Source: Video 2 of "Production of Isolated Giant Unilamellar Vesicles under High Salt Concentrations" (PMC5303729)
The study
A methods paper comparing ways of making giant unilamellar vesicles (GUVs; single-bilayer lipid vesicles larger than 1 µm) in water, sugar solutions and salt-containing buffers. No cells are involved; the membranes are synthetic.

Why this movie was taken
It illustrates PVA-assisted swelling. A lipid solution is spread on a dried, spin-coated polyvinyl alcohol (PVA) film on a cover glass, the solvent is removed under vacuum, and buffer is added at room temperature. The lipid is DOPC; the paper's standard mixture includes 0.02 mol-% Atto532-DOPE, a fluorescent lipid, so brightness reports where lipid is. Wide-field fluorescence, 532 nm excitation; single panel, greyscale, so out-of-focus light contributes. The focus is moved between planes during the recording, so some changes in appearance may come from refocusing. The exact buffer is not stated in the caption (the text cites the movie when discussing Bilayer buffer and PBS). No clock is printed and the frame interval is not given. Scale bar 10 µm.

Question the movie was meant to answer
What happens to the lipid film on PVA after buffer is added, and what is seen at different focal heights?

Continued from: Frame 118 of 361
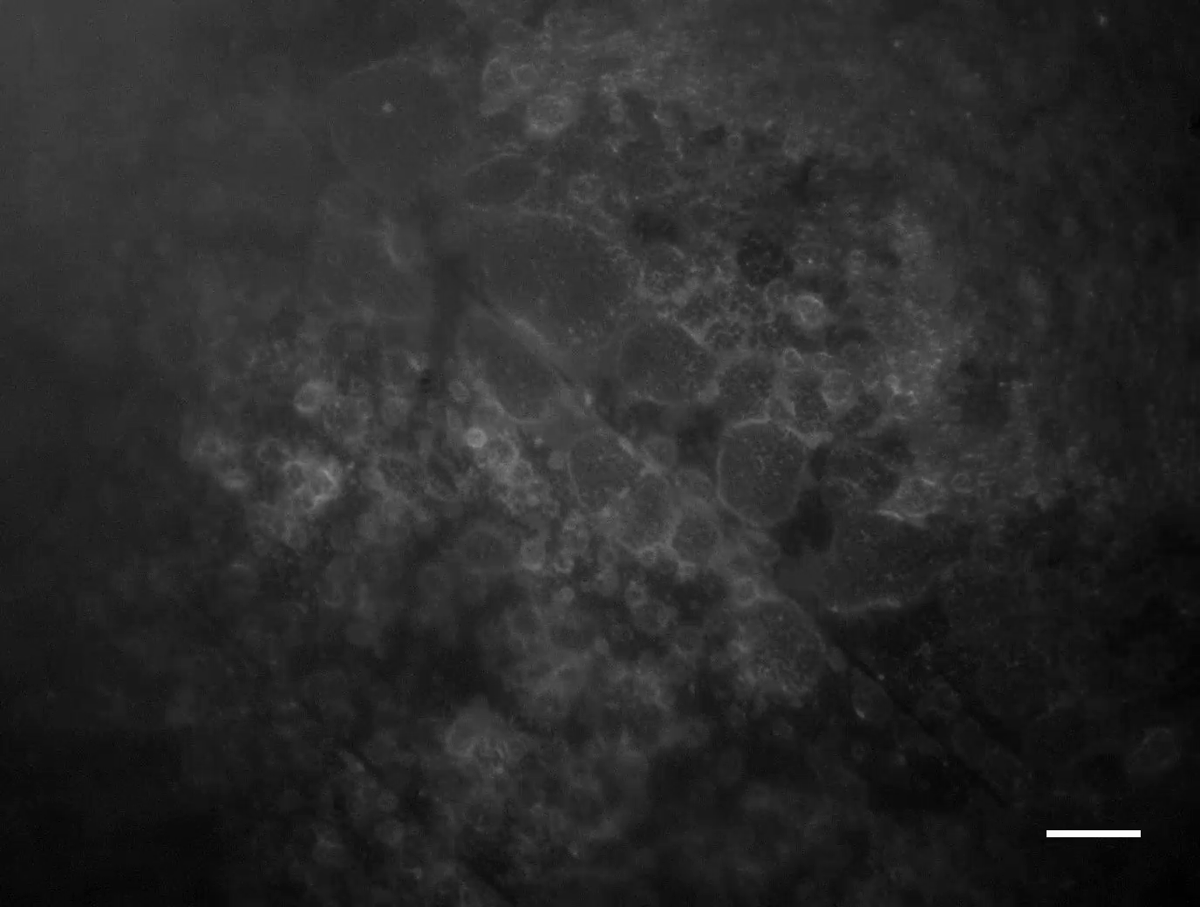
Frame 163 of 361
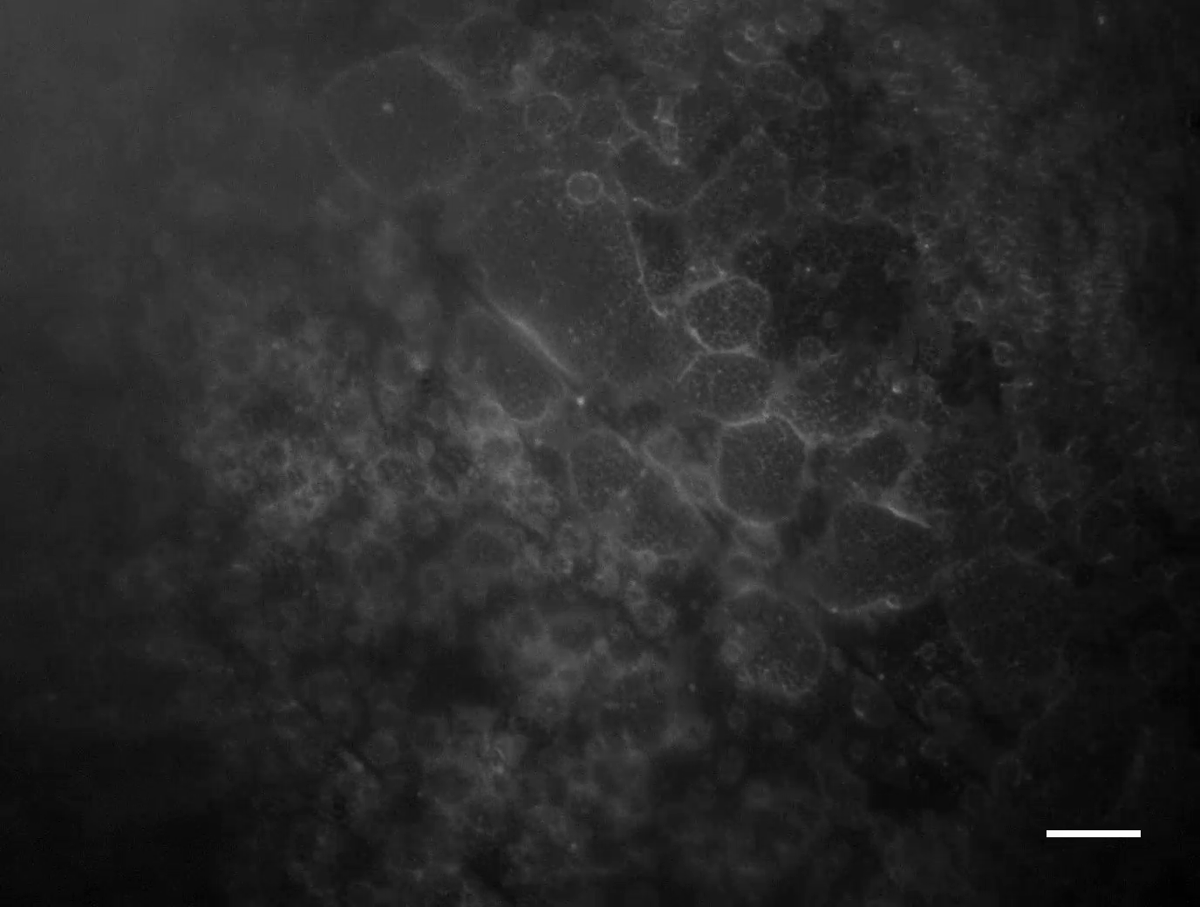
The membrane beyond the first line is now coarsening like a foam: crowded 2–4 µm rings give way to fewer compartments about 8–12 µm wide, with smooth shared borders often meeting in threes. The borders are probably bright because two membranes, or several, stand edge-on there.

Fusion now has better support. Early on, the border between the largest compartment beside the line and its neighbour disappears, leaving one outline over 20 µm long; two smaller compartments along the line later appear to share one outline. A 3 µm ring survives at the large one's margin, so contact does not guarantee fusion.

At the front, a dark area opens and widens to about 15 µm, while Atto532-DOPE-rich membrane beside it gathers into bright rings, then mostly fades. Faint rings inside show some lipid remains. Flat film farther out starts breaking into outlines, so detachment continues.

The older side blurs, probably because vesicles rise or pile up. Closure and unilamellarity remain unproven.

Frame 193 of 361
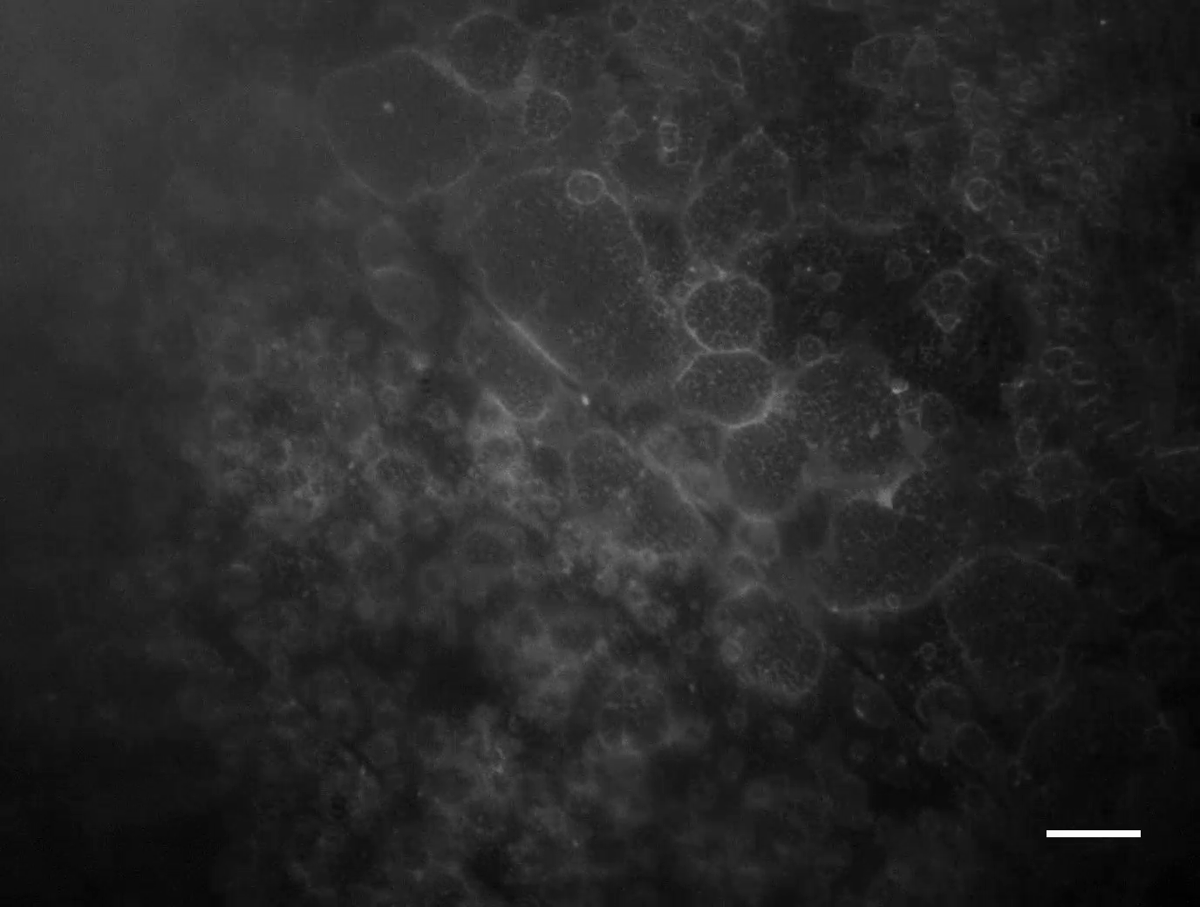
The foam beyond the first line keeps coarsening, and fusion now gains its clearest examples: three walls fail one after another, each within a single frame step. The speckled compartment behind the front swells slowly, then opens into the small compartment below it between frames 178 and 179; the broken wall leaves stubs that shrink to a speck. Between 187 and 188, the large compartment farther down joins its neighbour toward the front, and the bright wall beside them retracts into an Atto532-DOPE-rich wedge, probably surplus membrane. Between 192 and 193, the enlarged speckled compartment loses its wall with the neighbour about 9 µm wide toward the first line, leaving one space about 20 µm across. Nearby walls stay sharp at each step, so local fusion fits better than refocusing. Slow swelling followed by sudden wall loss suggests tension builds until a contact gives way.

The largest compartment beside the line hardly grows but bulges more smoothly into its neighbour, as fluid membrane under tension would. The 3 µm ring at its margin persists, so some contacts remain stable.

At the front, two dark areas merge into a gap over 20 µm across, leaving the membrane between them as an isolated ring about 5 µm wide. Film farther out breaks into 2–4 µm rings, repeating the earlier sequence. On the older side, two new faint outlines suggest vesicles still swelling or rising there.

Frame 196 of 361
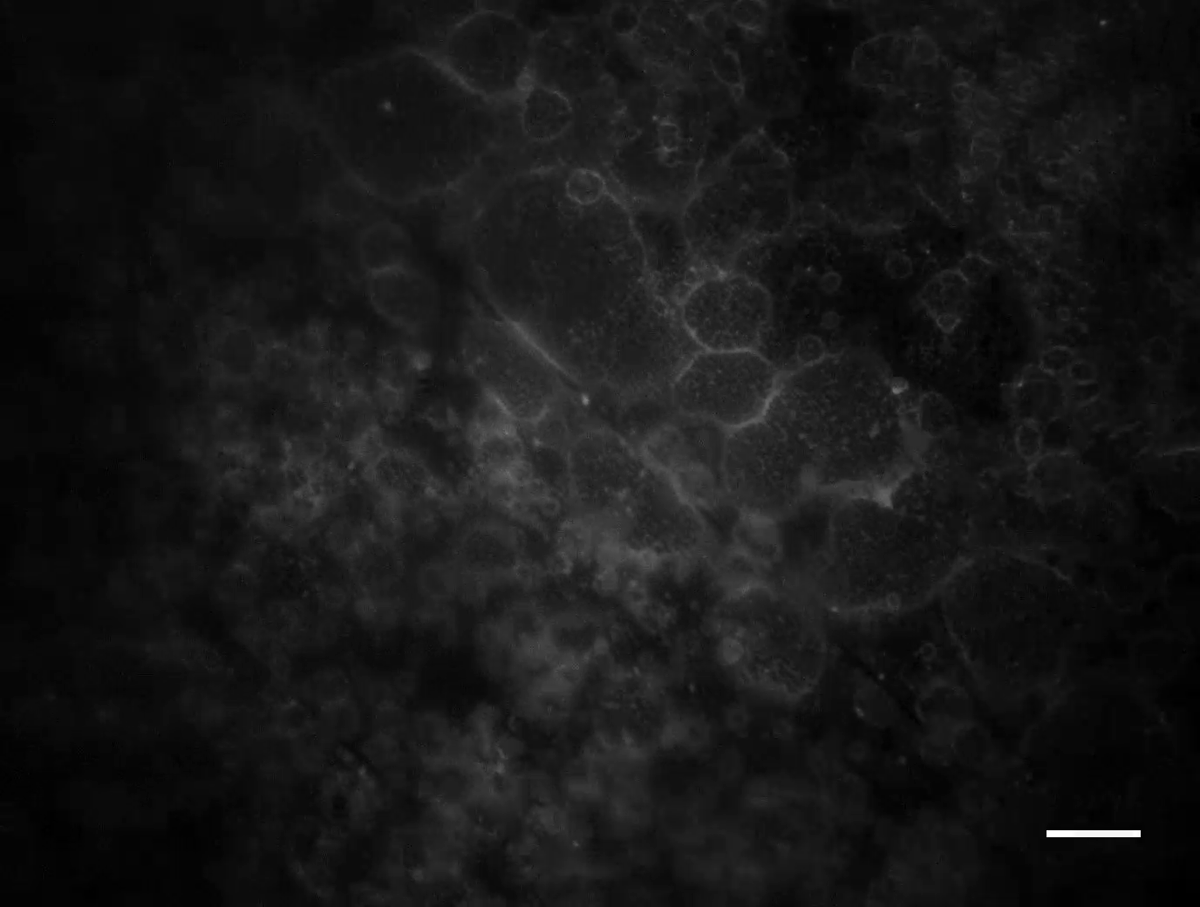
The membrane foam settles after its last fusion rather than losing another wall. The speckled space, already about 20 µm across when this interval begins, stays undivided, and the faint remnant of its lost wall fades further, as expected when fluid membrane spreads into the combined outline. The adjoining pair above keeps its bright shared border, so wall failure remains selective and probably depends on local tension or contact.

A bright Atto532-DOPE-rich rim becomes distinct between the fused space and the large compartment below, running from the wedge. Membrane therefore stands there, and these two have not merged; the rim was probably pulled taut, or rose into focus, as the fused space took its new shape.

At the front, a bright ring about 3 µm wide breaks up at frame 194 and is gone by 195, leaving a short strand, so it probably burst or fused with the film around it. The hazy background dims steeply while most compartments persist, which suggests less stray or out-of-focus light rather than lipid loss.

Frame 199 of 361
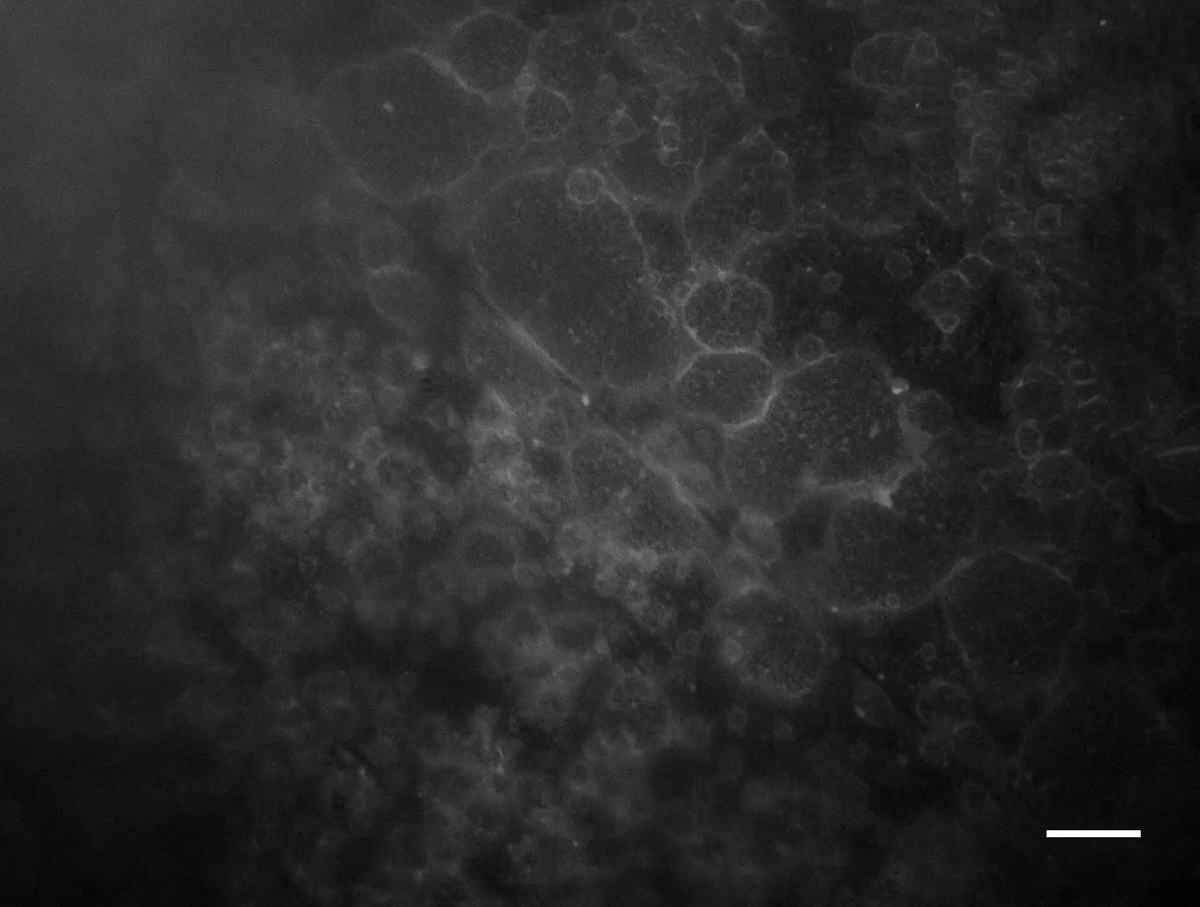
The membrane foam mostly holds its architecture through this short interval, while an abrupt brightening changes how much of it can be seen. The haze rises within one frame step, strongest over the older side's outer margin and extending where no membrane is resolved. Stray light or changed illumination therefore fits better than new lipid; drifting out-of-focus lipid is less likely because the rise is so broad and sudden.

The merged compartment remains a single space about 20 µm across, and its lost wall does not reappear in the brighter view, which strengthens the fusion reading. The rim separating it from the compartment below also persists, as does the paired neighbours' shared wall, so fusion stays selective.

Near the front, smooth outlines about 12 and 15 µm wide stand out more completely, and the film farther out shows more small rings instead of streaks. Continued swelling probably contributes, but clearer imaging could account for much of this apparent gain.

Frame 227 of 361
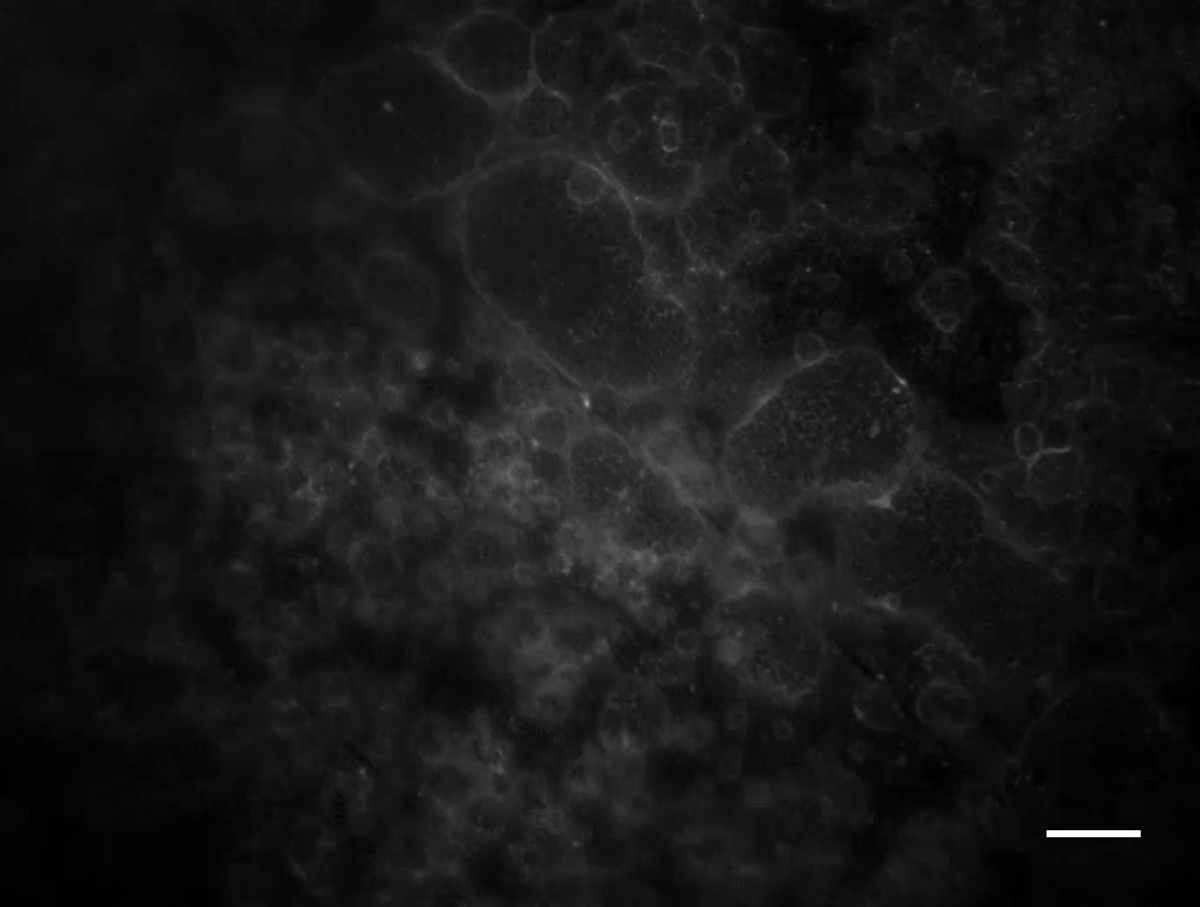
The foam keeps coarsening, now by losing whole compartments as well as shared walls. Two vesicle-like outlines on the older side lose their partition between frames 202 and 203 and become one oval about 8 µm long, a likely fusion. Near the front, the wall between two 12–15 µm compartments vanishes between 204 and 205, leaving a wider space with ragged edges, so fusion or partial rupture is possible.

The bright-walled pair that had resisted fusion stays intact until frame 214, then goes in two quick steps: the lower compartment by 215 and the upper by 216. Loss of the first probably unbalanced the tension on the second. The largest compartment bulges only about 2–3 µm into the freed space, too little to have absorbed the pair at this height, and the two large neighbours stay separate, so the pair more likely burst, detached or rose. Nearby rims stay sharp, arguing against simple refocusing. The speckled neighbour's edge becomes smooth and nearly straight, and the largest compartment's edge rounds out, as expected when fluid membranes lose a contact that shaped them; Atto532-DOPE specks remain inside them.

The late, abrupt fall in haze leaves most outlines in place, supporting stray or changed light over lipid loss.

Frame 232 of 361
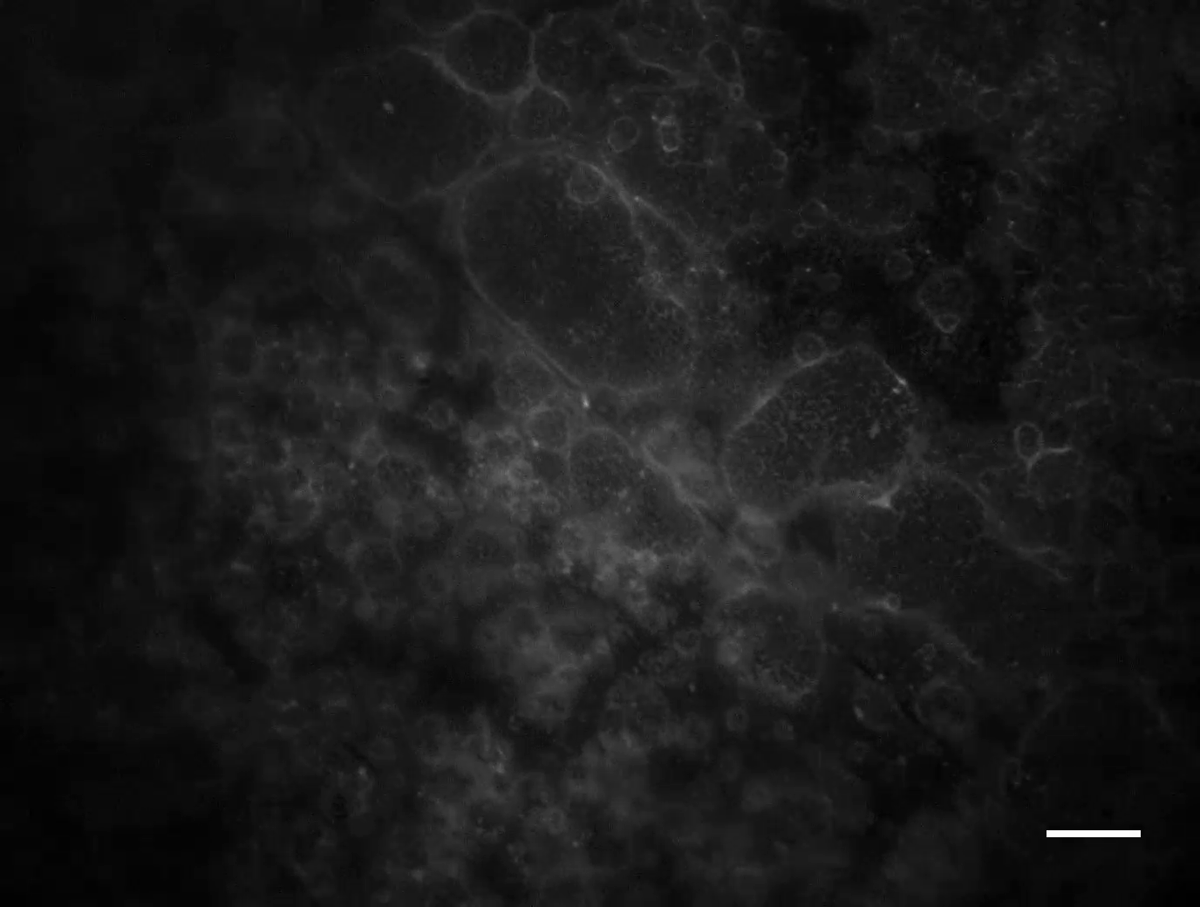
The foam undergoes another fast wall failure, just above the largest compartment. Neighbouring vesicle-like outlines, each roughly 10–14 µm across, lose their shared wall and the notch beneath it between frames 227 and 228. The two scalloped lower rims are replaced in that same step by one nearly straight Atto532-DOPE-rich edge along the margin of the large compartment, while part of the far rim stays in place. A single taut edge replacing two curved ones is what fusion would leave, because the wall no longer pulls the rim inward. Some of the front-side rim is lost, so partial rupture remains possible, and the full outline is not clear at this height. The 3 µm rings and bright body inside the area stay sharp, so a focus shift is unlikely; they are probably enclosed or lie beneath.

The large compartments and the small ring at the margin of the largest one barely change, so failure remains local. That would fit each compartment carrying its own tension and contacts rather than the whole foam collapsing. Beyond the front, some small outlines fade and a few rings become clearer, suggesting that the film there is still rearranging.

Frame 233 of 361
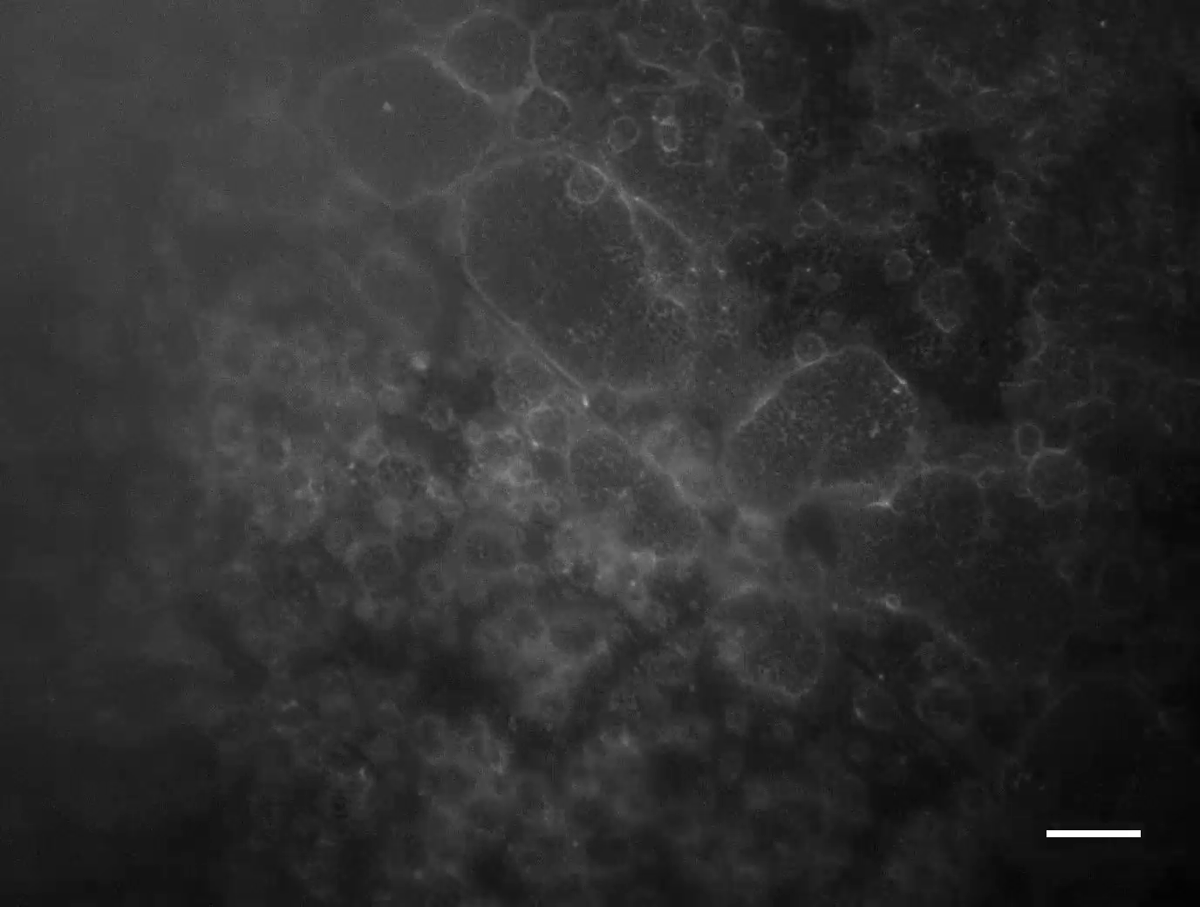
The membrane foam loses another wall near the front while most large compartments hold. The slanting rim that bounded the wide space below the merged 20 µm compartment disappears, and a nearly straight Atto532-DOPE-rich edge now runs from the speckled compartment's corner toward the small bright front ring. The wide space therefore extends up to that new edge, probably by fusing with the small compartment that lay between rim and ring. A short branched strand left inside is probably the torn remnant of the lost wall. The outline about 6 µm wide beneath the ring was already faintly present; its rim is now clearer, so it is not newly inflated.

The haze jumps again, strongest over the older side's outer margin, where little membrane is resolved, so stray or changed light still explains it better than new lipid. The clearer rim of the roughly 19 µm compartment beyond the wide space was also faintly present before and is not new growth. Because the wall change coincides with this jump, recording may have paused, and its speed cannot be judged. The walls of the pair above the largest compartment do not reappear in the brighter view, so their loss is real.

